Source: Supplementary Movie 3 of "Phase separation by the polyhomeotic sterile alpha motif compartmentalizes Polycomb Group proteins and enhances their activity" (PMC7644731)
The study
The authors work in vitro with Mini-Ph, a purified, truncated form of the Drosophila Polycomb Group protein Polyhomeotic that keeps its three conserved domains (HD1, the FCS zinc finger and the SAM). They mix it with DNA or chromatin and examine the assemblies by microscopy.

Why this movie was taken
It is part of the basic description of Mini-Ph mixed with DNA without histones; the two companion movies use chromatin. There are no cells. Grey signal is Mini-Ph labelled with Alexa 647 (for imaging, a small labelled fraction is mixed with unlabelled protein); DNA is not shown in this channel. The bright bodies are what the authors call Mini-Ph-DNA condensates. Single panel, spinning-disk confocal, 100x oil objective, glass-bottom well. The printed clock runs from 00:00 to 06:40 over 21 frames, most likely min:s, so about 20 s apart (the clock format is not stated). Scale bar 5 µm.

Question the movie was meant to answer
How do the Mini-Ph-DNA bodies behave over several minutes, in shape, size, position and when they are near one another?

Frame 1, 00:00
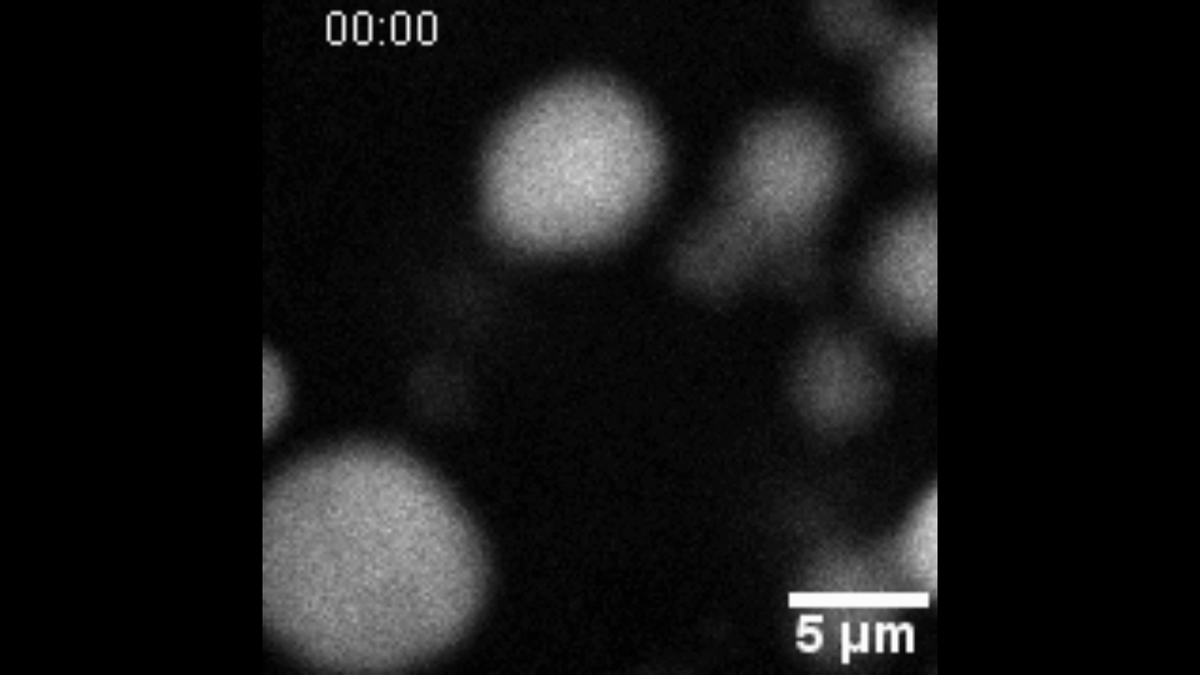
Mini-Ph and DNA have already separated into a protein-rich dense phase and a depleted surrounding solution. Rounded bodies, the largest roughly 6 to 8 µm across, hold nearly all the visible Mini-Ph, while the liquid between them is almost dark. From other work, the FCS zinc finger binds nucleic acid and the SAM can join head to tail with other SAMs. One long DNA can therefore hold many Mini-Ph molecules, and SAM contacts can probably link these assemblies into a network. With no histones present, nucleosomes cannot be needed for these bodies to form. DNA is not shown here, so its place inside them is taken from the authors' description.

Mini-Ph fills the large bodies fairly evenly, without a shell or obvious cavities, and their smooth, curved edges suggest surface tension acting on a deformable material. The body in the upper part of the field is slightly out of round, which could reflect incomplete relaxation or contact with the glass. Fainter bodies probably lie partly outside the confocal plane, so their dimness need not mean less protein. A dim lobe beside one smaller body may be touching it or merely overlapping at another depth.

A still cannot separate liquid from gel. The test is whether touching bodies merge and round up, stick without merging, or stay apart.

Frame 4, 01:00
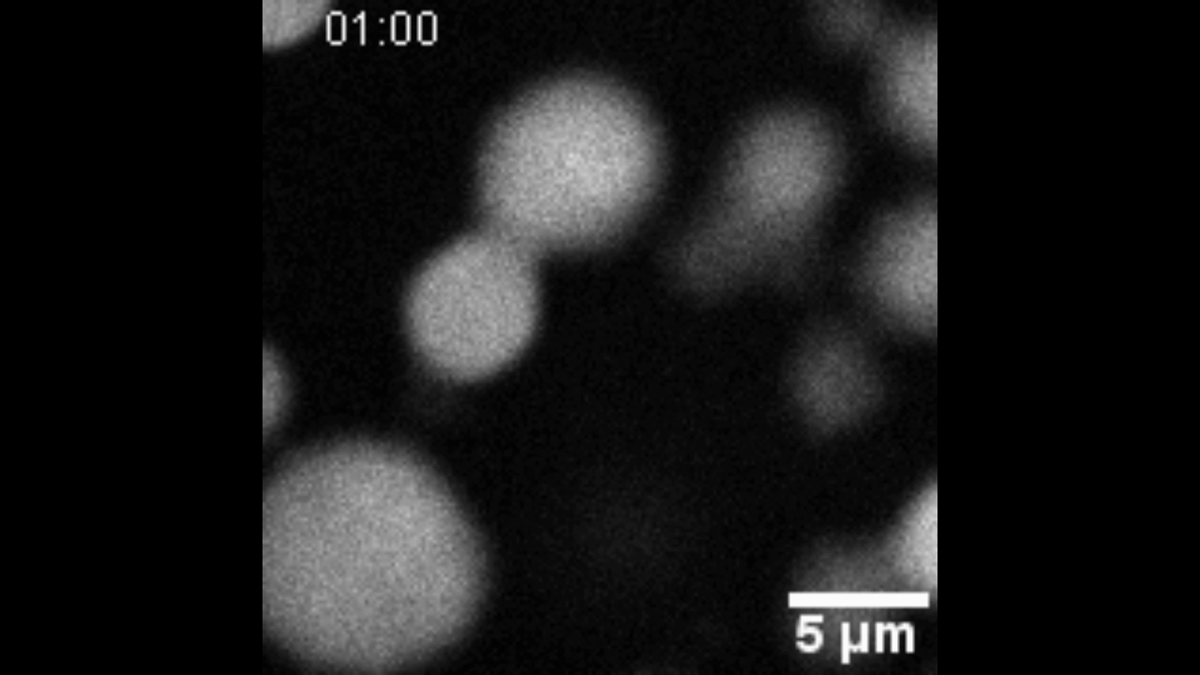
A Mini-Ph-DNA body has come down beside the upper large one, and the two now appear to be starting to join. At 00:00 only a broad, faint haze marked its place; at 00:20 it was there, about 4.1 µm across and already sharp-edged. It therefore most likely sank in from above as a ready-made sphere, since condensing anew from the depleted solution would be very fast and would need no haze beforehand. Its outline widens to about 4.5 µm by 01:00, probably through further settling or spreading on the glass rather than uptake of protein.

At 00:20 the pair barely touch; by 01:00 Mini-Ph signal bridges them in a neck roughly 2 µm wide, though overlap at different depths could add to it. A widening neck would mean that Mini-Ph-DNA contacts can break and re-form, letting surface tension pull material into the junction. Other peptide and protein droplets of 3 µm radius fuse in under two seconds (PMC8514506), so this material is probably far more viscous or partly elastic. Another body enters at the field's edge, while the older neighbours hardly move, suggesting they rest on the glass.

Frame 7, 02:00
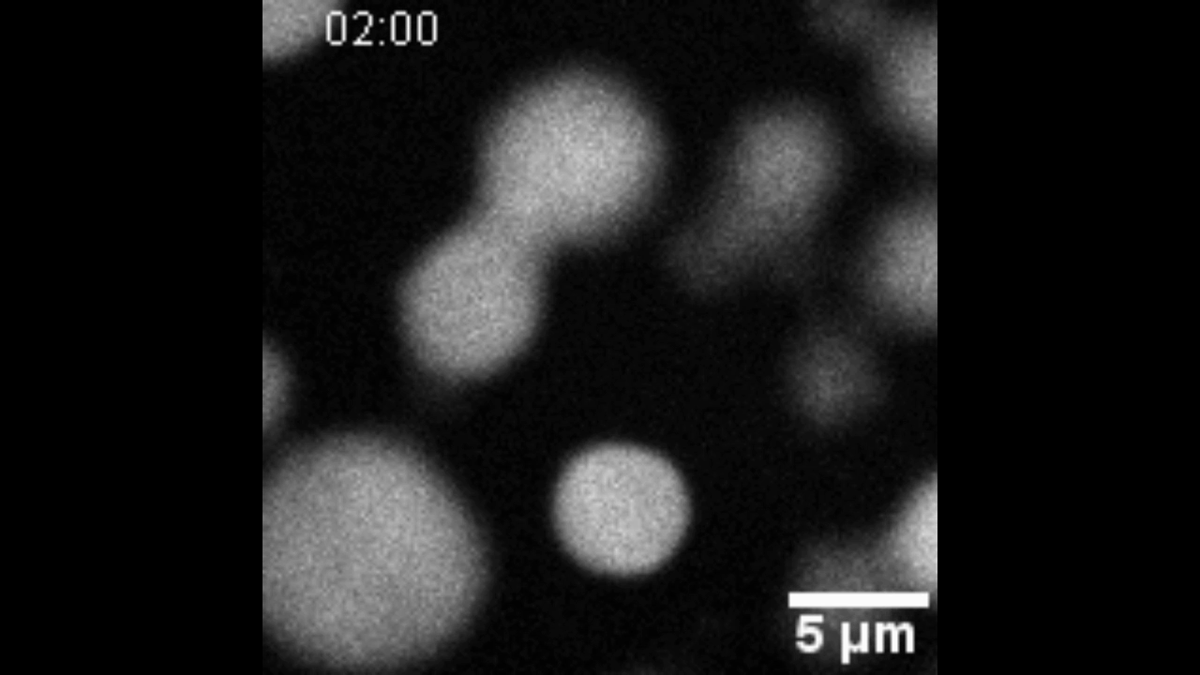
The two joined Mini-Ph-DNA bodies are merging slowly. Their neck widens from roughly 2 to 3 µm and its Mini-Ph signal becomes almost as strong as in the bodies themselves, so simple overlap in depth is now less likely. Their centres stay about 6 µm apart. Material is therefore filling the junction before the pair shortens, as in early coalescence of viscous drops, perhaps with added drag from the glass. Exchange of SAM and DNA contacts probably permits this flow, but the movie does not show those bonds.

Another body arrives in the open space: a barely visible haze at 01:00, a faint spot at 01:20, a sharp disc about 4.4 µm wide at 01:40 and 4.9 µm at 02:00. That sequence fits an already formed sphere sinking into the focal plane better than new condensation. The earlier arrival's edge has softened as it broadened, possibly because it is flattening onto the glass. The newcomer remains separate, roughly 2 to 3 µm from its large neighbour.

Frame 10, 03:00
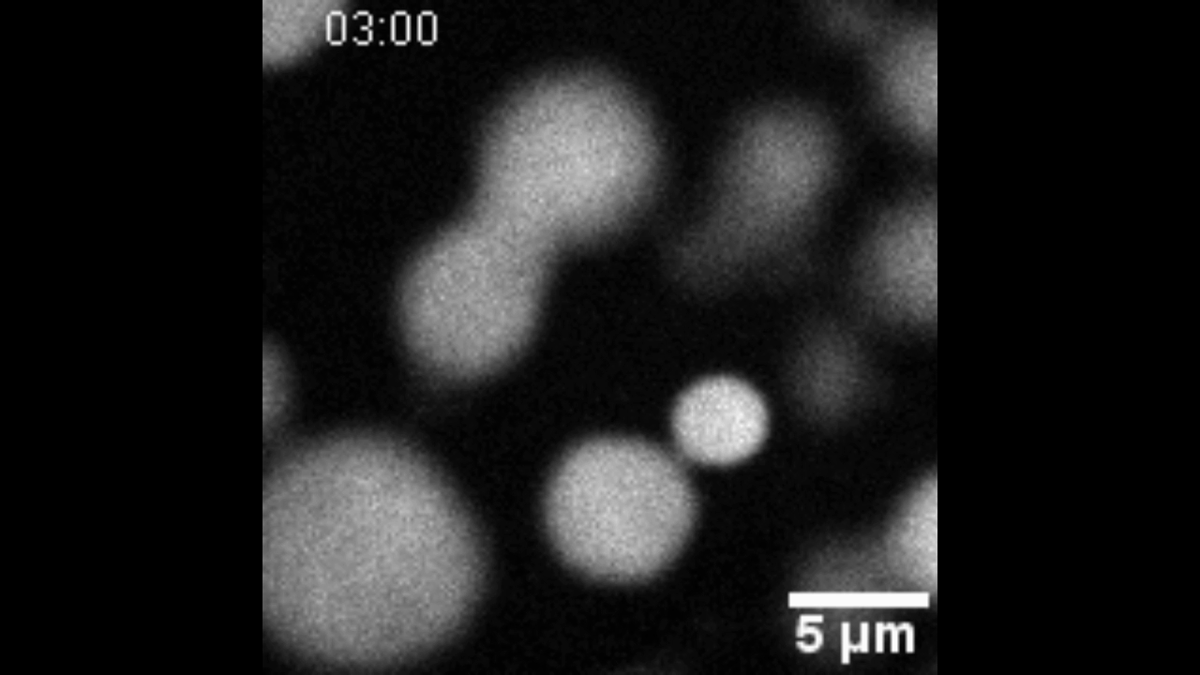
A third Mini-Ph-DNA body has come down, this time against the previous newcomer, so a second contact is starting while the first pair is still fusing. It is only a trace of haze at 02:40 and a sharp disc about 3.4 µm wide at 03:00, again fitting delivery of a ready-made sphere from above. Faint Mini-Ph signal lies at the contact, but there is no clear neck yet.

The newcomer is about 15% brighter than the body it touches. That body has widened from about 5.0 to 5.3 µm with a softer edge, yet its Mini-Ph signal has not dimmed since it landed. The largest settled body nearby keeps its width of about 7.8 µm, so broadening belongs to recent arrivals rather than the whole field. They probably slump and spread on the glass after landing; Mini-Ph condensates made with chromatin are reported to wet glass (PMC10821450). Uptake from the dark solution is a weaker explanation.

In the older pair, the neck thickens only slightly, to perhaps 3.2 µm, and the dumbbell persists. Slow rounding fits a viscous or partly elastic Mini-Ph-DNA network, or one held by the glass.

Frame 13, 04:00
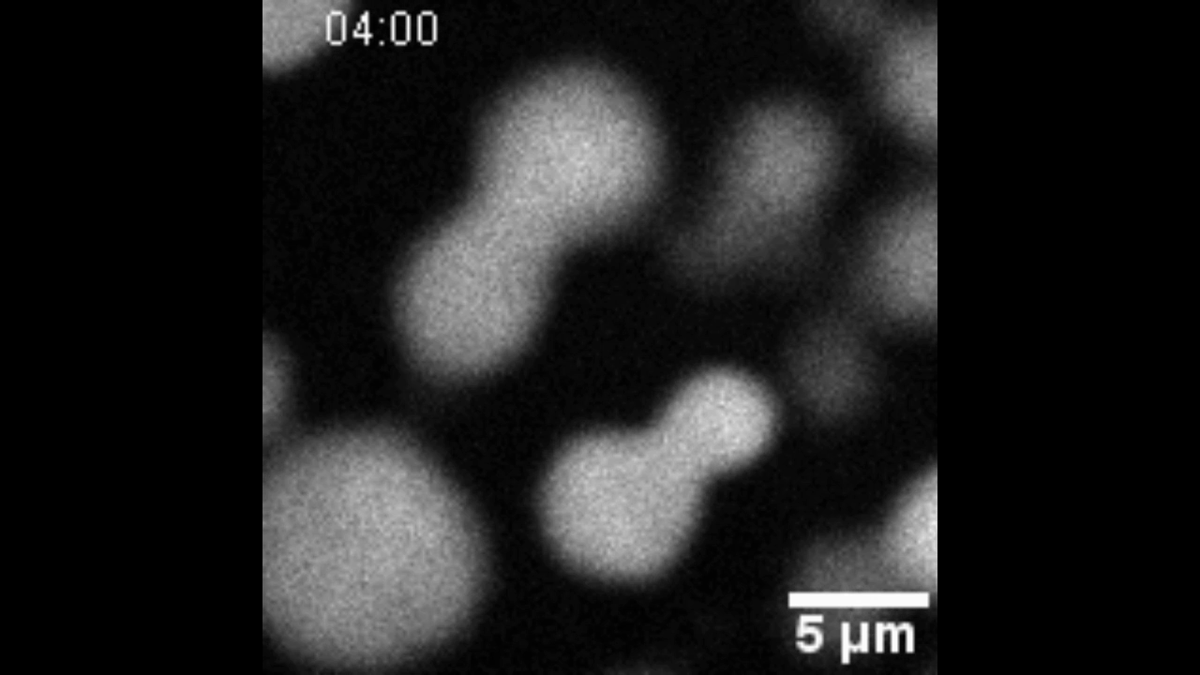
The second contact has become a true fusion: the small Mini-Ph-DNA body and its larger neighbour now share a continuous, protein-filled neck. It widens from a trace at 03:00 to roughly 2 µm at 03:20, 2.5 µm at 03:40 and nearly 3 µm at 04:00. Fast early filling that then slows fits surface tension pulling viscous material into a sharply curved junction, where the drive weakens as the curve relaxes. Seeing this twice suggests that merging is a general property of the material.

The centres again stay put, about 4.8 µm apart, while both bodies broaden by only about 0.3 µm. Glass adhesion probably holds them while they spread. Mini-Ph signal remains strongest in the smaller body and grades through the neck, but its excess over the larger body has fallen from about 15% to 10%, which could mean slow mixing, but differing heights could do the same.

The older neck keeps widening, from about 3.2 to 3.7 µm, without the pair shortening, so complete rounding, if it occurs, takes much longer than bridging.

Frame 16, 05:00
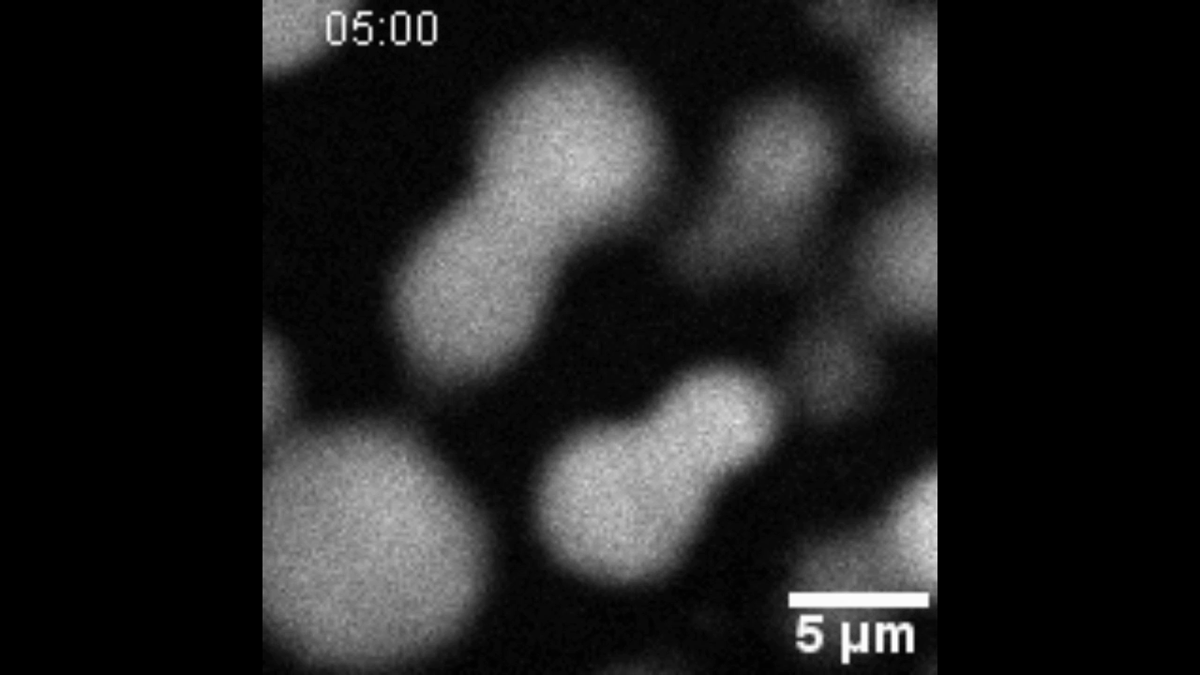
The newer Mini-Ph-DNA pair keeps coalescing by filling its junction, while its two halves hold their places. The neck widens from nearly 3 to about 3.5 µm, almost as broad as the small body, so the sharp notches open into shallow curves. The centres remain roughly 4.7 to 4.8 µm apart, and the pair is therefore becoming a tapered rod rather than a sphere. Surface tension is probably moving viscous material into the concave waist, while adhesion to the glass resists shortening.

Mini-Ph signal hardly evens out further during this minute: the small body stays some 7 to 10% brighter than its partner. In the older pair, the upper body is still about a fifth brighter than the one that joined it, nearly four minutes after a bridge was clear. Full mixing of protein has therefore not been shown in either pair, although differing heights could also keep the signals unequal; a single label at one depth cannot separate these.

The older neck creeps to about 3.9 µm without the pair rounding up. No new body lands. The gap between the small body and its dim neighbour is filling with faint signal, but no more than their blurred edges would add up to, so the two have not visibly joined.

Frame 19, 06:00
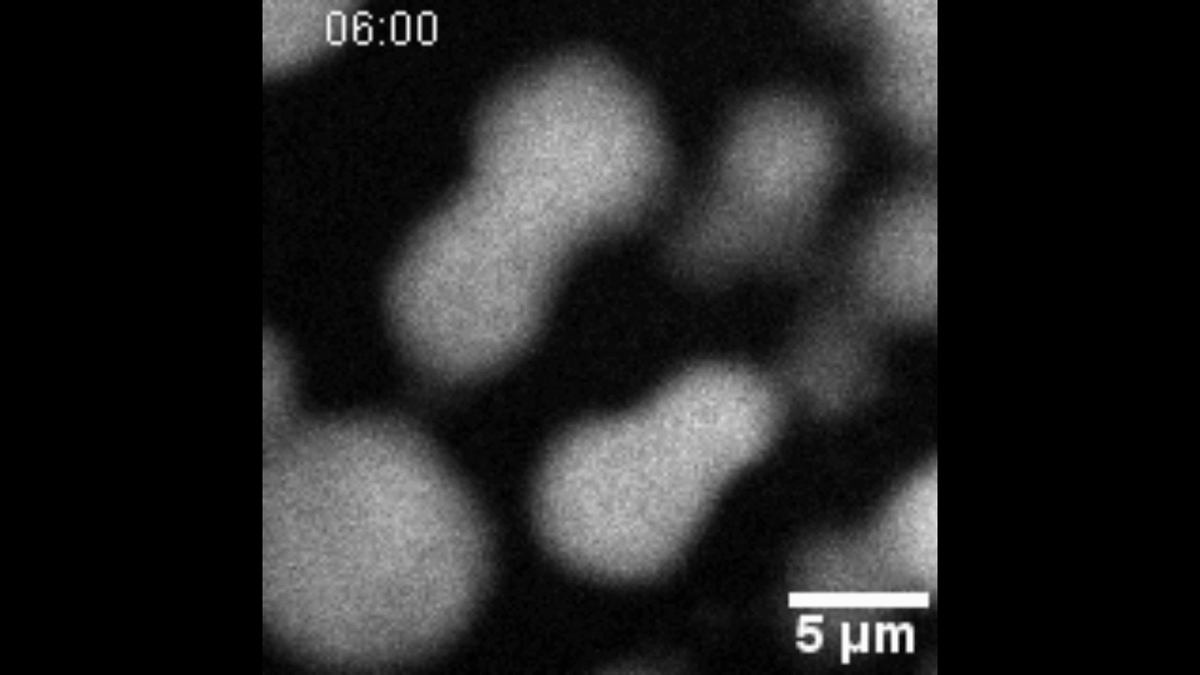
A third contact appears to be forming at the field's edge, where another Mini-Ph-DNA body comes into the plane against an established neighbour. Only faint haze lay above that neighbour at 05:00. A bright edge shows at 05:20, and by 06:00 Mini-Ph signal runs continuously between the two with little notch. This again fits a ready-made body arriving and starting to join, although both are cut off by the field, so their neck cannot be measured and overlap in depth remains possible.

The two followed pairs keep filling slowly. The newer neck gains about 0.45 µm, to 4.0 µm, less than in the previous minute; the older gains about 0.35 µm, to 4.2 µm. Neither pair shortens. All four joined bodies have also broadened since 04:00, so some of this widening is probably spreading on the glass rather than flow into the waist. The largest settled body still measures about 7.8 µm, which argues that a change of focus is not the main cause. With shallower curves, surface tension has less drive, and glass adhesion or slow exchange of Mini-Ph-DNA contacts probably limits the rest. The small half of the newer pair is still slightly brighter. The dim neighbour remains unmerged, perhaps because it lies at another depth.

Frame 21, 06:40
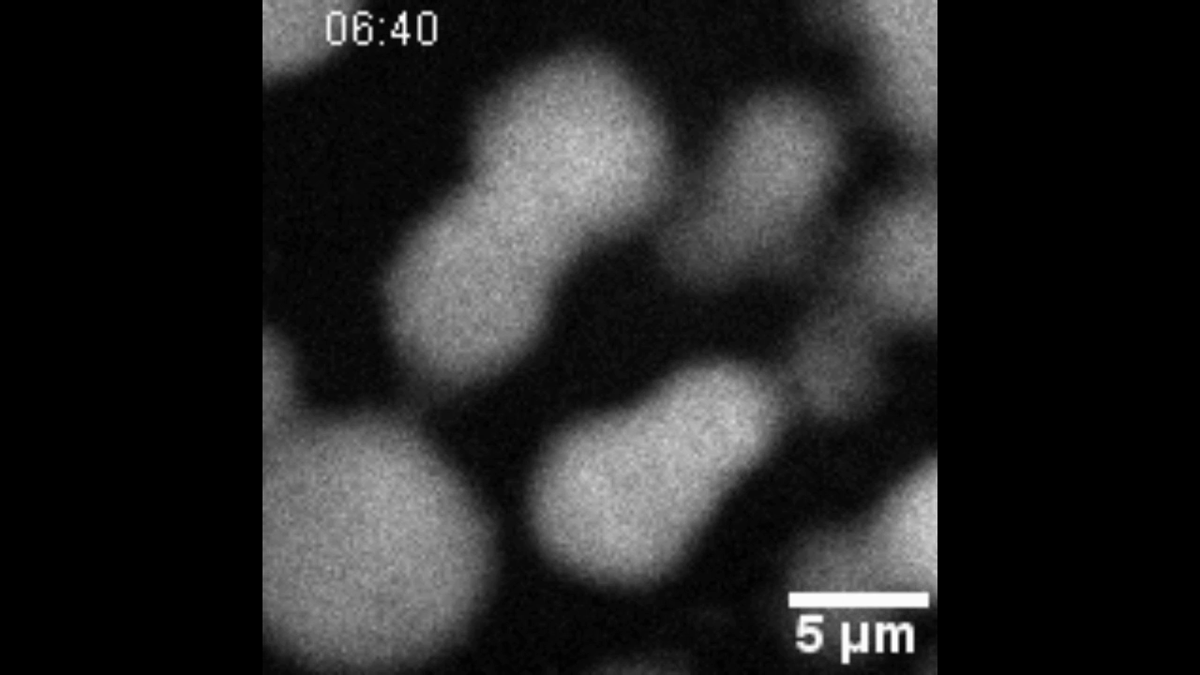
The bodies that have already joined are still relaxing slowly. The older neck widens from about 4.2 to 4.5 µm and the newer from 4.0 to 4.2 µm, while their joined bodies broaden and neither pair shortens. The older pair is therefore still changing as fast as the newer one, so it has not arrested.

Beside the older pair, Mini-Ph signal rises over the faint lobe of the dim body and over the gap toward the pair together. The lobe was already continuous with its body at 00:00, so this is not a new contact. Material flowing along the dim body could even out its signal, but the rise also fills the gap, and earlier landings were preceded by a similar haze. Another body settling overhead is thus at least as likely, and no neck to the older pair can be claimed.

The two halves of the newer pair are now nearly equal in Mini-Ph signal, whereas the older pair's halves still differ by about a quarter. Overall, Mini-Ph-DNA bodies bridge within about a minute but remain unrounded after roughly 3.5 and 6 minutes. That fits a viscous or viscoelastic material, probably held by the glass, but cannot tell slow flow from eventual arrest. Testing internal exchange would need photobleaching.

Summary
Mini-Ph, probably through DNA binding and SAM-SAM links, is held in protein-rich bodies surrounded by depleted solution, without histones. At 00:00 (clock read as min:s), bodies up to roughly 8 µm wide already exist, so the movie shows how they behave after forming. They gain neighbours by delivery: a haze, then a sharp disc, comes into the plane at 00:20, about 1:40 and 3:00, probably ready-made spheres sinking from above. The first joins the large upper body, with a bridge by 01:00 that fills to about 3 µm by 02:00, 3.9 µm by 05:00 and 4.5 µm by 06:40. The third joins the second from 03:00, and their neck reaches nearly 3 µm by 04:00, 3.5 µm by 05:00 and 4.2 µm by 06:40. Surface tension probably drives viscous material into each junction, then weakens as the curves relax. Another contact appears at the field's edge from 05:20. At 06:40 both followed pairs are still elongated, their centres hardly closer. Newly landed and fusing bodies also broaden and soften, probably spreading on the glass.

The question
The movie answers it partly. Touching Mini-Ph-DNA bodies can fuse: the bridge seen at 02:00 and the second neck at 04:00, smoother at 05:00 and 06:40, show this clearly. Bodies mostly hold their positions while new ones enter the plane; the largest settled, unfused body keeps its shape and its width of about 7.8 µm. Fusion is slow, and neither pair becomes a single round body within the movie. The companion chromatin movies likewise show touching bodies that bridge but stay unrounded for one to two minutes or more. The dim body beside the newer pair never visibly merges, though it may lie at another depth. The movie cannot show whether fusion would finish or arrest, whether Mini-Ph exchanges inside, or what DNA does, and one plane cannot give volumes.

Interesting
First, the fused pairs fill their necks without shortening, and both lengthen by about 0.3 to 0.4 µm between 04:00 and 06:40 as their ends broaden. Some late neck widening is therefore probably spreading. Adhesion to the glass could pin them, or the Mini-Ph-DNA network could be partly elastic. Mini-Ph condensates with chromatin are reported to fuse readily and wet glass (PMC10821450), which favours adhesion. I am confident of the shape change, but not the cause. Fusion on passivated glass or in optical traps would separate these.

Second, the two pairs differ in how evenly Mini-Ph is shared. In the newer pair the small half's excess falls from about 15% at 03:00 to 10% at 04:00 and 4% at 06:40. In the older pair the upper half stays brighter, from about 15% at 00:20 to 25% at 06:40. This could be slow mixing or differing heights; confidence is low. Mini-Ph-chromatin condensates of two colours fuse but intermix slowly (PMC10821450). Fusing bodies carrying differently labelled Mini-Ph, and separately labelled DNA, with z-stacks, would test whether protein and DNA mix at different rates.

Third, no small body visibly shrinks beside a large one, the largest does not grow, and the solution stays dark apart from a slight late haze, probably from bodies out of the plane. Growth here may depend on coalescence rather than Mini-Ph passing through solution. Confidence is moderate, given the short movie. Tracking volumes for hours and measuring dissolved Mini-Ph would test it.

